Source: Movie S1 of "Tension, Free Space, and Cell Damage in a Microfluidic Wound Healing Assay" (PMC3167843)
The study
The authors culture confluent sheets of mouse mammary epithelial cells (CLS-1) inside a fibronectin-treated microfluidic channel 500 µm wide. Parallel laminar streams expose chosen parts of a sheet to different solutions, so that the effects of free space and of cell damage on sheet migration can be studied separately.

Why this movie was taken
It documents the first step of the assay, local delivery of trypsin, an enzyme that cuts proteins. The left lane carries 0.05% trypsin; the middle and right lanes carry cell culture medium. The streams run side by side along the channel, and the pump is set to 15 µl/min for this step. Single-panel brightfield imaging, with no fluorescent marker. 52 frames, about 10 s apart if evenly spaced; the printed clock runs from 0 to 8 min 30 s. Scale bar 100 µm. The field may not show the full width of all three lanes.

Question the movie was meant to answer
How do cells in the trypsin stream and cells in the neighbouring medium streams behave during the flow, when, and where across the field?

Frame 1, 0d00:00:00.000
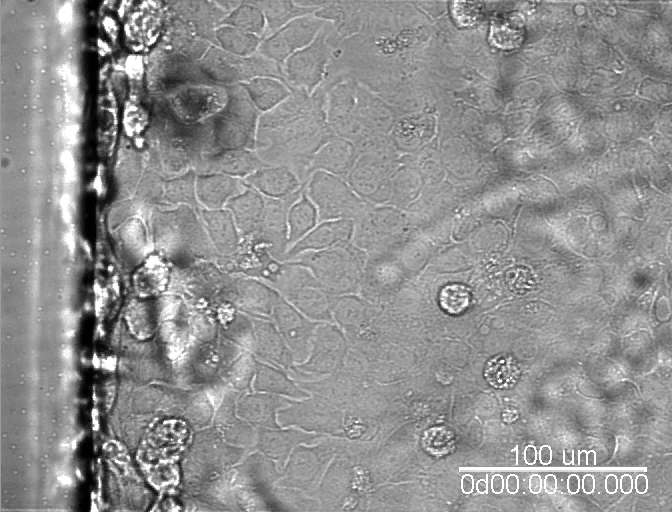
These mammary epithelial cells form a confluent sheet that holds itself flat by two sets of attachments: in epithelia generally, integrins grip the fibronectin on the floor and cadherins join neighbour to neighbour, while actomyosin keeps the cells spread under tension. Trypsin cuts the exposed parts of such adhesion proteins and matrix after lysine and arginine, so a cell that loses its grip should be pulled round by its own cortex. The experiment asks whether that release stays within the enzyme's lane, since laminar streams mix only by diffusion, and whether neighbours in medium keep their hold even as they lose the cells beside them.

At the start the sheet is still intact. Cells between the channel wall and mid-field are broad and thin, with faint nuclei and thin bright borders that meet without open gaps, and cells farther into the medium side also look flat, though out-of-focus material blurs some of them. A few round, granular, refractile cells sit on or in the sheet on both sides and cluster along the wall; they are probably dying, loosely attached or dividing cells that predate treatment. Nothing yet marks a trypsin boundary, so the enzyme has either not arrived or not yet cut enough bonds.

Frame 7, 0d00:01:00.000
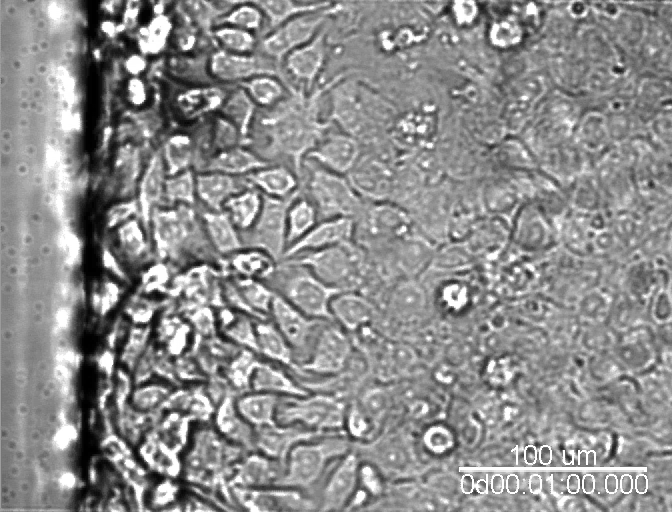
Cells on the wall side have begun to lose their grip and pull in, so trypsin has probably reached its lane and cut enough cadherins and integrins for the actomyosin cortex to win. The change becomes clear from about 30 s. Broad polygons shrink into narrower, thicker bodies with pointed ends, and narrow gaps open between neighbours that had met edge to edge. The tapered ends suggest that each cell still hangs on at a few contacts while the rest of its margin retracts. Rapid shrinkage fits recoil of existing tension better than active crawling. Focus also shifted, reversing edge contrast, so the darker outlines alone are not evidence of retraction; the changed cell shapes are.

The response fades roughly 130–150 µm from the wall. Beyond that, most cells still look broad and flat, and the round cells already there keep their places, as expected if the enzyme stays largely in its stream. No clear wave of detachment has followed yet: cells are contracting but mostly still attached.

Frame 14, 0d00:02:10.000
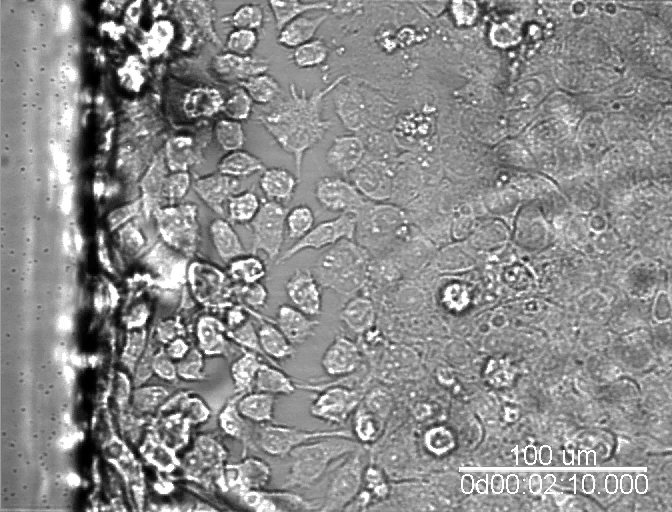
The trypsin-side sheet is breaking up into single cells, because the enzyme has now cut enough cell-cell and cell-floor bonds for cortical tension to round the cells up. The narrow gaps merge into lanes of bare floor, plain by about 1:40, and many tapered cells then become compact, granular bodies by 2:10. Timing varies between neighbours: one cell has rounded by 1:10, while a large star-shaped cell still hangs on by thin spikes, probably retraction fibres on surviving adhesions. Such differences probably reflect how many adhesions each cell has and how exposed they are.

In the pile near the wall, clumped cells separate into distinct round bodies, and a bright, blurred one suggests that a cell is lifting out of focus. Most rounded cells nevertheless stay in place, so rounding precedes release.

Rounding and bare floor reach only about 120 µm from the wall; between there and about 150 µm the border cells are still flat and partly contracted. Beyond that the sheet stays flat and joined, despite losing neighbours, which supports confinement of the enzyme to its stream, with a weaker dose at its fringe.

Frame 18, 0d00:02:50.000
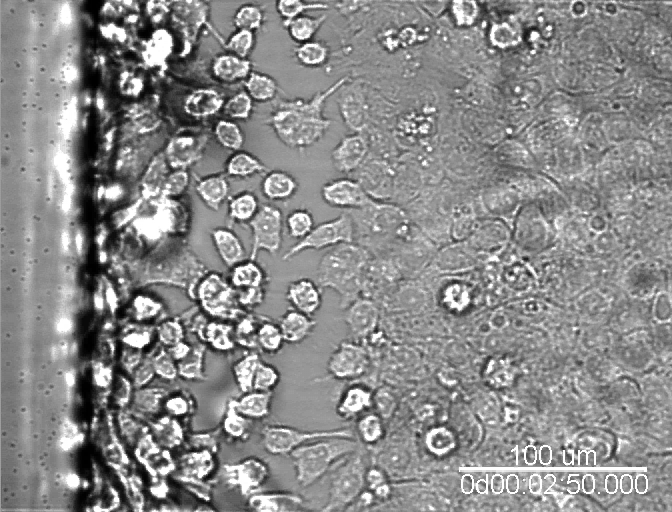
Trypsin-lane cells are now losing their last anchors, so the cortex can finish rounding bodies that retraction fibres had held stretched. The star-shaped cell keeps its long rear spike until about 2:40, then has pulled it in by 2:50, leaving a compact body with one long fibre toward the intact sheet. A strand crossing the clump near the wall also retracts, and its neighbours round up. Such abrupt losses fit fibres under tension failing once too few adhesions remain.

Near the wall, a blurred, out-of-focus mass moves about 25 µm upstream, mostly after 2:30, uncovering a thin, flat cell on its downstream side. Flow cannot push it that way, so it is probably a lifted flap or clump being reeled in by tension in its remaining upstream attachment, once the downstream one gave way. Most rounded cells still resist the flow.

At about 125–145 µm from the wall, border cells contract further and one rounds fully, widening the bare strip, yet some stay tethered to flat neighbours. The medium-side sheet holds.

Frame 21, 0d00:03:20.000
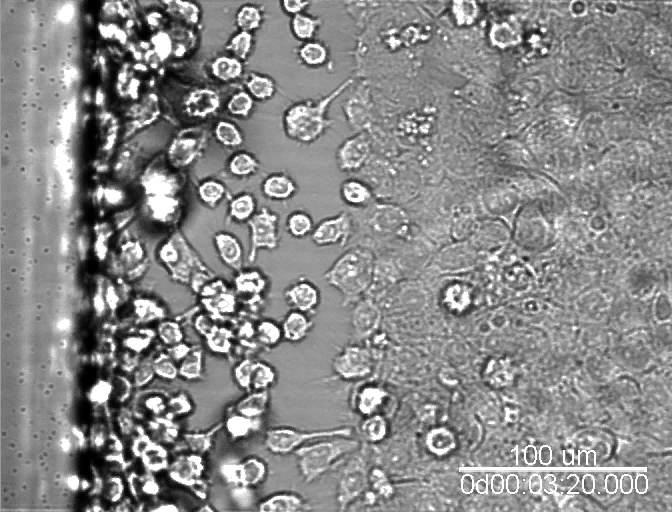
Cells at the lane border now recoil mainly toward the intact sheet, probably because trypsin frees their exposed side while the medium-side contacts still hold. One elongated border cell draws into a small round body, still joined to its flat neighbour by a thin tail. A nearby cell loses its long spike by 3:10, and flat margins pull back, widening the bare strip. Along the border the edge retreats by a median of about 4 µm in 30 s, from roughly 124 to 130 µm from the wall, so contraction is catching up cell by cell at the boundary, while the sheet more than about 30 µm behind it moves less than 1 µm.

Near the wall, the blurred mass is pulled roughly another 10–15 µm upstream, and the broad flat cell collapses within 30 s. Its wall-facing margin retracts first, leaving a narrow strap between the mass and the cell clump, as expected if tension shortens it between surviving attachments. The star-shaped cell also rounds, keeping one fibre.

Some lower cells turn brighter and blurred, suggesting they are lifting, yet most rounded cells stay put. The medium-side sheet remains joined.

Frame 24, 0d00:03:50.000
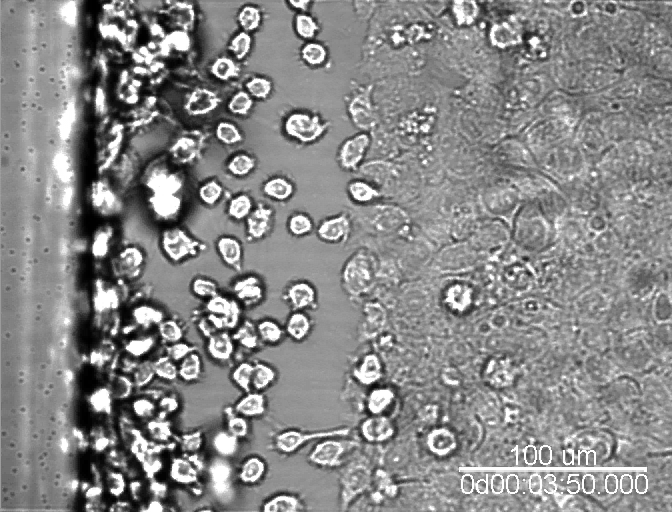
Tethers are now failing in quick succession, and each failure lets the cortex finish rounding a cell. The star-shaped cell loses its last long fibre by 3:30, and its body hardly shifts, so some hidden contacts beneath it must still hold. The strap near the wall narrows to a thin strand by 3:40. By 3:50 its link to the clump has gone and the cell has drawn up toward the blurred mass, against the flow, which suggests that stored tension pulls it to whichever end outlasts the other. A small cell at that end of the clump also becomes distinct.

The lane border keeps catching up. One flat edge cell rounds abruptly between 3:40 and 3:50, while others become compact ovals or pull their points in toward the sheet. One cell still hangs by its long tail. The edge retreats about another 5 µm, to roughly 134 µm from the wall, and the sheet 50 µm or more behind it does not move, so these border cells probably mark the diffuse fringe of the trypsin stream.

Near the lower wall, blurred, lifted cells shift slightly without being swept away, probably because they remain tethered.

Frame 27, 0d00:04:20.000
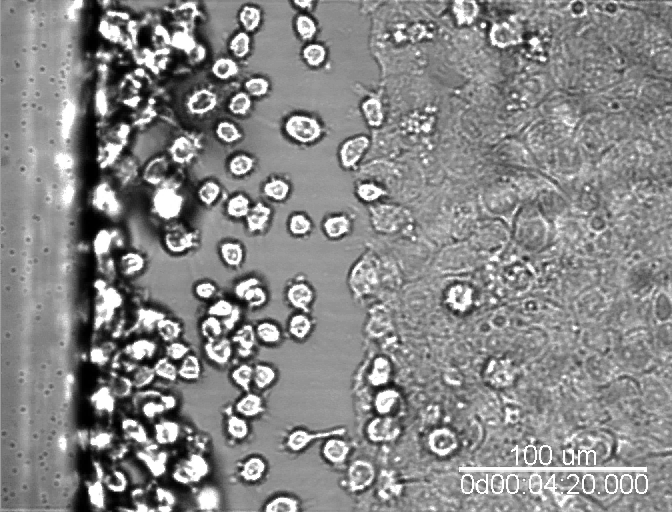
The trypsin-side edge of the intact sheet is now recoiling as a linked margin, probably because the border cells are losing their grip on the floor while their cadherins still join them to neighbours in medium. The margin draws back about 3–5 µm along most of its length and up to about 10 µm in its upstream part, mostly by 4:10, and several rounded cells along it move with it. The movement fades with depth: cells 30–40 µm behind the edge shift about 1 µm and those beyond 60 µm hardly at all, so the first few rows absorb the recoil.

Individual border cells also finish rounding: two flat or triangular ones become compact ovals, while the long-tailed cell shortens its tail and is drawn about 4 µm toward the sheet with the tail's tip fixed, as expected if that far end holds better than the body. In mid-lane, the largest cell loses its last corner.

Near the lower wall, blurred cells shift along the channel as the neighbouring clump thickens, and one blurred cell is no longer separately visible. Probably linked cells are peeling up together; free cells should leave much faster.

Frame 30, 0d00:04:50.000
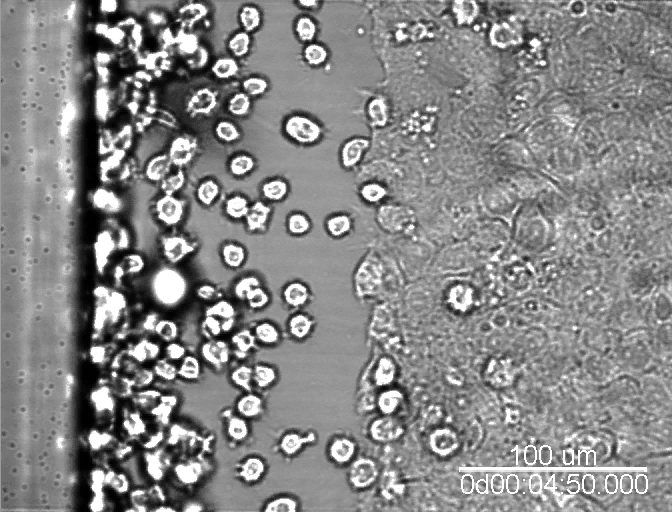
Trypsin has now weakened a link that held the blurred body near the wall. After stretching along the channel by 4:40, it jumps about 45 µm downstream by 4:50 and becomes rounder, so probably one tether tore and another caught it, since a free cell should leave the field at this flow. Rounded, still attached cells now show where it had been, which means the body was lifted above them. At the lower edge of the field another blurred body vanishes in the same 10 s, perhaps the first cell here to be carried away.

The long-tailed cell loses its grip at the sheet end: the tip that had stayed fixed lets go by 4:30, the tail drops to less than half its length, and the body slips back about 4 µm, undoing its earlier pull toward the sheet.

At the lane border the visible edge recoils only another 1–3 µm, to about 140 µm from the wall, and a pointed cell becomes oval. The cells just behind the edge still drift toward the medium side at about 2 µm per minute, as fast as before, so tension continues to relax there. The sheet in medium holds.

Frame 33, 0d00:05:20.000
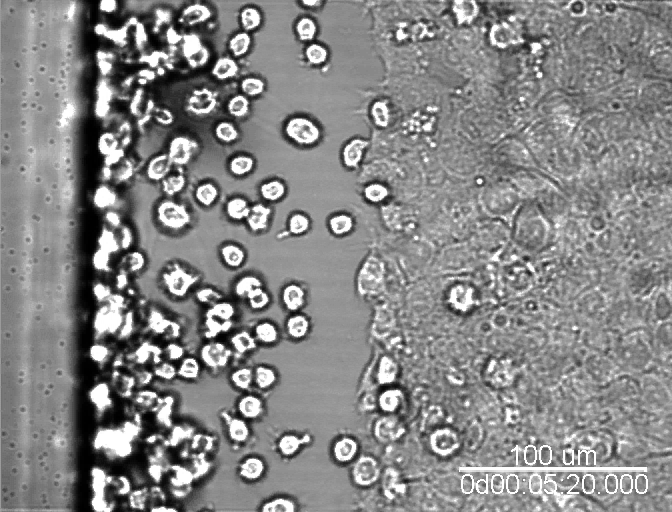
Trypsin has now weakened adhesion near the wall enough for flow to move cells that cortical tension had already rounded. The lifted round body leaves its perch by 5:00, exposing bare floor, while a blurred mass appears about 70 µm downstream over the lower pile. It is probably that body caught on other cells, though a locally lifting clump would look similar. The mass then becomes irregular and settles about 20 µm farther along, so something still holds it.

The ragged cell just upstream of the vacated spot slides about 17 µm downstream, mostly after 5:00. Such gradual slip fits a few bonds breaking or stretching one after another; a free cell should leave at once. Nearer the upper wall, a thin strand-like cell shortens into a small oval.

At the lane border, one flat cell contracts, but the margin recoils only about 1 µm and the cells behind it drift far more slowly than in the previous half minute. The sheet in medium stays joined, so surviving adhesions now roughly balance its tension, while detachment is just starting.

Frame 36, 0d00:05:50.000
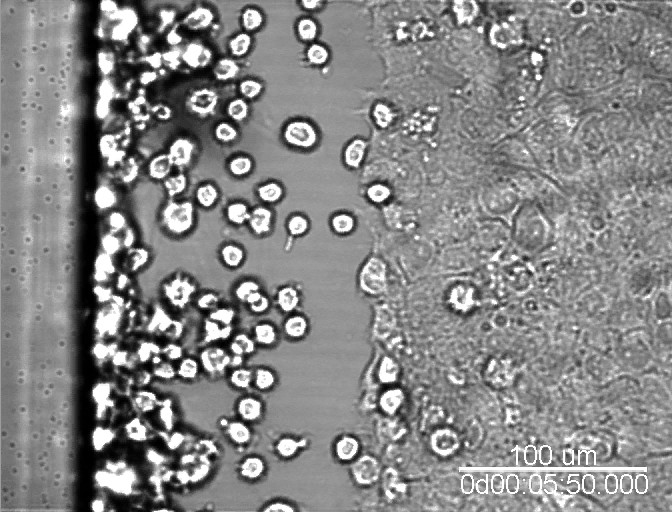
Flow is now testing which contacts trypsin has spared. Near the lower wall, the blurred mass creeps about 20 µm farther downstream, mostly by 5:40, and uncovers a compact rounded cell. It was therefore lying over other cells, and such slow travel means something still holds or snags it. Another blurred mass appears near the upper wall between 5:40 and 5:50; it is either a clump lifting locally or one arriving from upstream.

Beside the clump, the ragged cell draws in its last corner by 5:30 and slips about 6 µm downstream, as if its remaining bonds fail one by one. About 108 µm from the wall, an otherwise round cell trails a thin fibre, which swings from facing the wall to pointing downstream while the body stays put, so the fibre's far end is probably free and the anchors lie beneath the body. It is probably a retraction fibre that has come loose, or a membrane strand drawn out by the flow.

At the lane border one pointed cell becomes oval, but the sheet margin barely moves and the medium side stays joined. No isolated mid-lane cell leaves, so rounded cells still keep enough adhesion to resist this flow.

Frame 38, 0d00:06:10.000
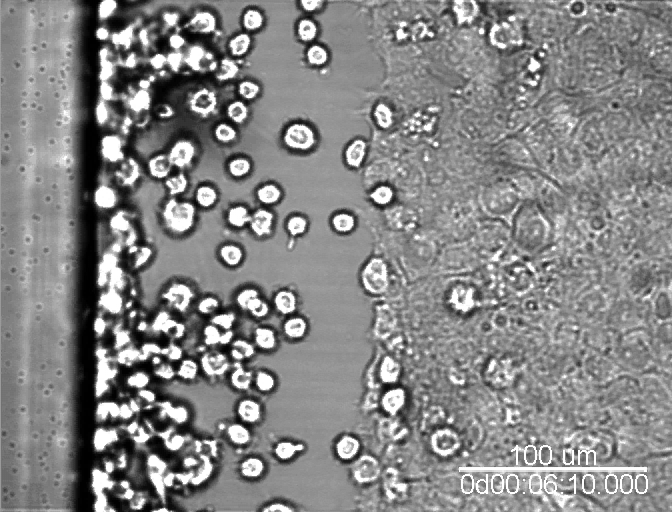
Cells piled along the wall are now letting go more readily than isolated cells in mid-lane, probably because many are held only by neighbours in the pile, whose links trypsin is also cutting, while flow pulls on those that stand highest. By 6:00 the blurred mass near the upper wall has left its place, and a blurred body appears about 35–40 µm downstream. This may be the same mass caught again, or a clump lifting locally. The mass at the lower wall also disperses or leaves by 6:00, exposing separate cells, one of them tapered as if still anchored at its tip. Between these sites, several cells in the pile brighten and blur, as expected if they are rising off the floor.

In mid-lane, a spiky cell and an angular neighbour pull in most of their points, so rounding is finishing there without release. At the lane border, one rounded cell slips about 2 µm toward the sheet and keeps a short point facing the trypsin lane, but the margin and the medium-side sheet hold.

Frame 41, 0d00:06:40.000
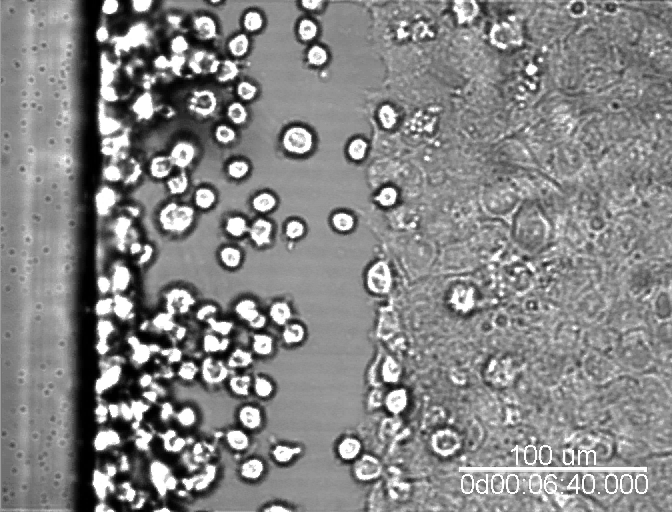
Trypsin has now weakened the floor contacts of many mid-lane cells enough for them to yield to flow, so the resistance noted earlier is beginning to fail. Several isolated rounded cells creep 3–6 µm downstream, mostly after 6:20, and two adjoining cells travel about 5 µm side by side. The deeper sheet stays fixed, which rules out stage drift. Slow slip fits a few remaining bonds breaking or stretching, since none of these cells leaves. Upstream cells and those nearest the lane border barely move downstream; the border cells have probably met less enzyme.

The round cell with the thin fibre slips about 2 µm toward the fibre's tip while the tip stays put, so either the tip is still anchored or the fibre is retracting. The largest mid-lane cell finishes becoming circular.

Along the wall, a blurred clump separates into distinct bodies by 6:30, probably as cell-cell links fail. At the lane border, recoil picks up again: several rounded cells draw about 2 µm toward the sheet, and the cells just behind the edge move more than 1 µm after over a minute of near standstill. More enzyme may be reaching their contacts, though trypsin is not visible. The medium-side cells remain flat and joined.

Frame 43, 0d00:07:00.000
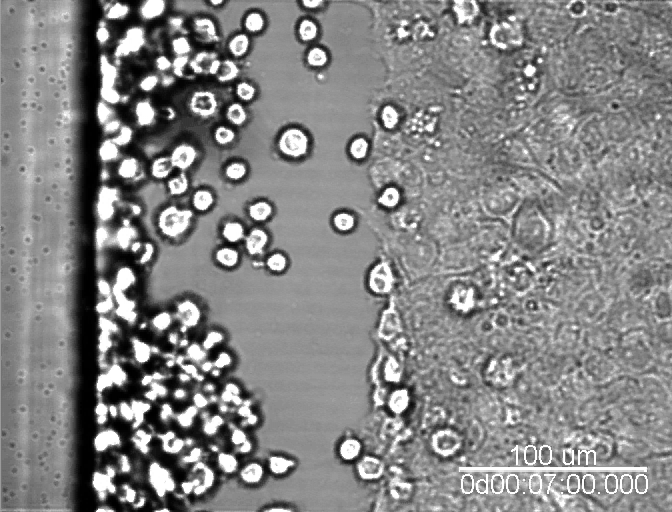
Trypsin has now cut enough floor contacts for the lower wall clump to yield to flow while its cells still cling together. The clump swings like a flap: its free outer end travels roughly 45–50 µm downstream and folds toward the wall, while cells nearer the wall move under 10 µm and act as the hinge. The move is fast by 6:50 and continues to 7:00, baring floor upstream and closing over a bare pocket and neighbouring cells downstream. Here, then, cell-cell links or entanglement (perhaps by sticky debris) outlast adhesion to the floor, so the link failure seen earlier along the wall is not uniform.

In mid-lane, the round cell with the thin fibre jumps about 18 µm by 6:50, then is caught beside a small group of cells. Its fibre swings round and travels with it, so the tip was not a lasting anchor. Neighbouring cells creep 3–6 µm downstream. The lane border recoils about 1 µm in these 20 s and the cells just behind it follow at a similar pace, so the renewed recoil continues, and the medium-side sheet holds.

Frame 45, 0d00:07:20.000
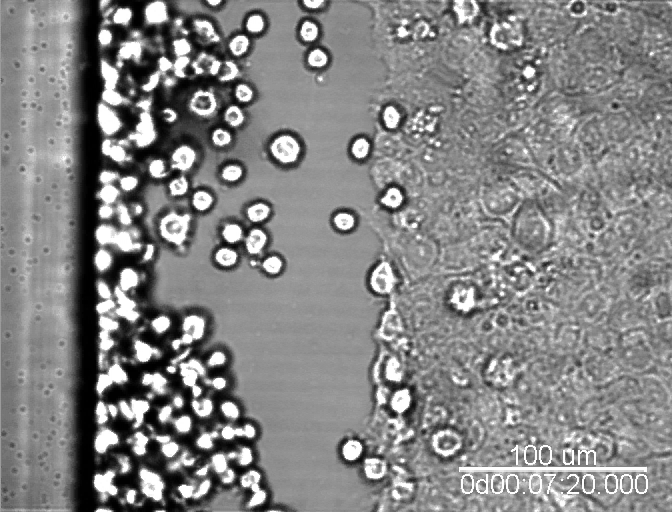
Trypsin has now loosened the lower wall clump internally, so it is settling and loosening instead of swinging as one flap. Its upstream and outer cells still travel about 7–12 µm downstream, far less than before, and by 7:20 many that had been packed together stand as separate round bodies. Cell-cell links are therefore probably failing, though cells settling into focus would also look more distinct. The long-tailed cell, which the clump's outer edge has now reached, creeps about 4 µm by 7:10, then leaves its place; an elongated cell at the clump's edge may be the same one, pivoted inward.

In mid-lane, the largest cell, long fully round, begins to slip: about 6 µm downstream and toward the wall, gradually, as if a few basal bonds still drag. Several neighbours creep 1–3 µm the same way. Border cells instead draw 1–2 µm toward the sheet, so tension still acts there, while the medium-side sheet stays flat and joined.

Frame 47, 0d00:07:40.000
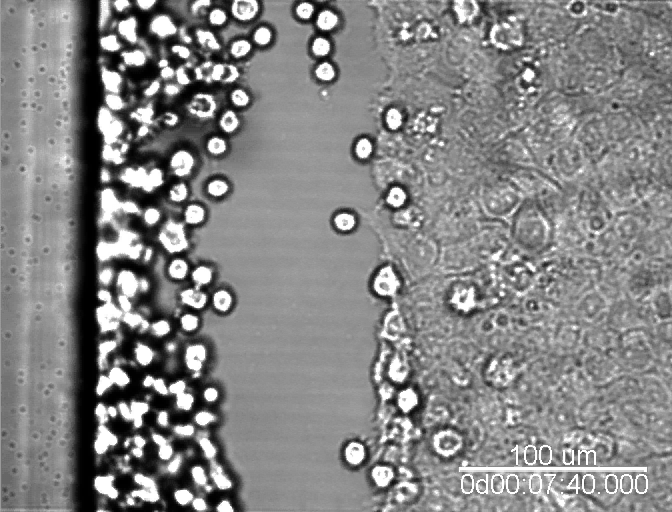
Trypsin has now cut the last floor contacts of several mid-lane cells, so creep gives way to abrupt release. The largest cell is displaced about 35 µm downstream and toward the wall by 7:30, apparently catching beside the small group below it. By 7:40 that group has moved about 30 µm the same way and rearranged while staying close together. The added drag may have broken its final anchors, and cell-cell links, debris or residual matrix strands may hold it together. The largest cell can no longer be told apart; it may have left or be hidden among its neighbours.

The lower wall clump's free side also draws in about 15–20 µm toward the wall, mostly after 7:30, widening the bare lane. Upstream cells slide about 8 µm downstream as others enter view.

Border cells instead draw 1–3 µm toward the sheet in 20 s, and the sheet just behind them moves at 2.5–3.5 µm per minute, faster than in any earlier interval. The floor grip at this edge is therefore probably still weakening, not merely relaxing. The medium-side sheet stays flat and joined, so release remains confined.

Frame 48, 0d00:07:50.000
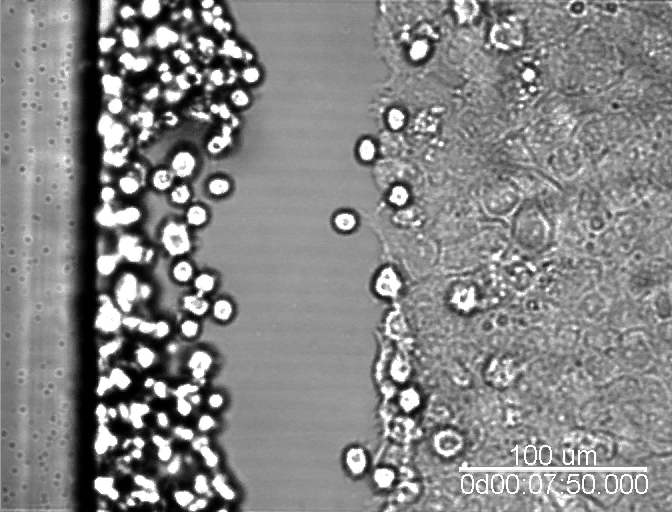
Trypsin has now weakened adhesion far enough toward the lane border for cells there to release outright. Four rounded cells about 110–120 µm from the wall are all gone within 10 s. Their near-simultaneous loss suggests that they were linked, or that a passing clump dragged them off their last anchors. A bright round cell also appears on top of the intact sheet, about 20 µm inside its edge and beside an older granular body; it is probably a drifting cell that has just snagged there. It lies about 50 µm to the side of the four, and laminar flow would carry them along the channel instead of across it, so it more likely came from upstream.

Near the upper wall, a dense mass of cells moves in and covers much of the floor between the scattered cells, probably a peeled clump from upstream caught by cells still anchored there. Farther down, blurred clumps break apart and bare patches of floor, while rounded neighbours creep 2–4 µm downstream.

Most border cells still shift 1–2 µm toward the sheet, one slips about 4 µm downstream, and the medium-side sheet remains flat and joined.

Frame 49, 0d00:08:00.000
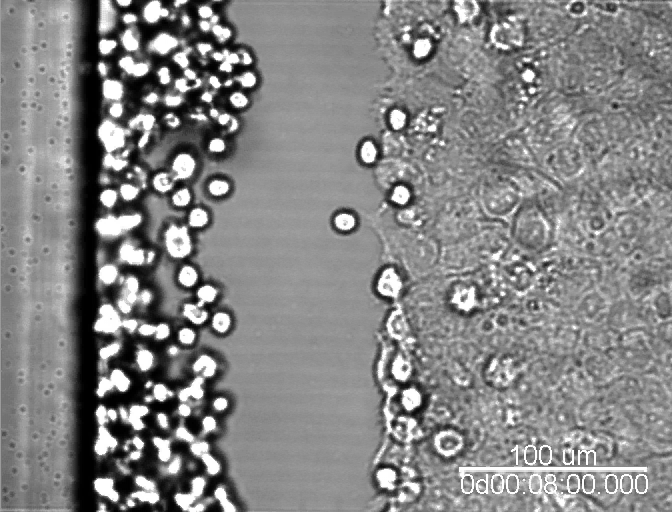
Trypsin has now freed another cell at the lane border: the rounded cell beside the lower sheet margin, about 140 µm from the wall, disappears within 10 s, leaving the thin flat edge behind it in place. Its contacts with the sheet therefore failed before the sheet's own grip. A lone round cell higher up does not move, so anchorage still varies even between cells in similar positions.

In mid-lane, the dense mass near the upper wall slows, shifting only about 2–3 µm at its outer edge, as if jammed against cells that remain anchored. A cell hanging from its downstream edge separates into a distinct round body, probably as a cell-cell link or strand fails. Farther down, a small group creeps 4–7 µm downstream, while several cells upstream of it move 2 µm or less.

Most border cells still draw about 1 µm toward the sheet, which stays flat and joined in medium.

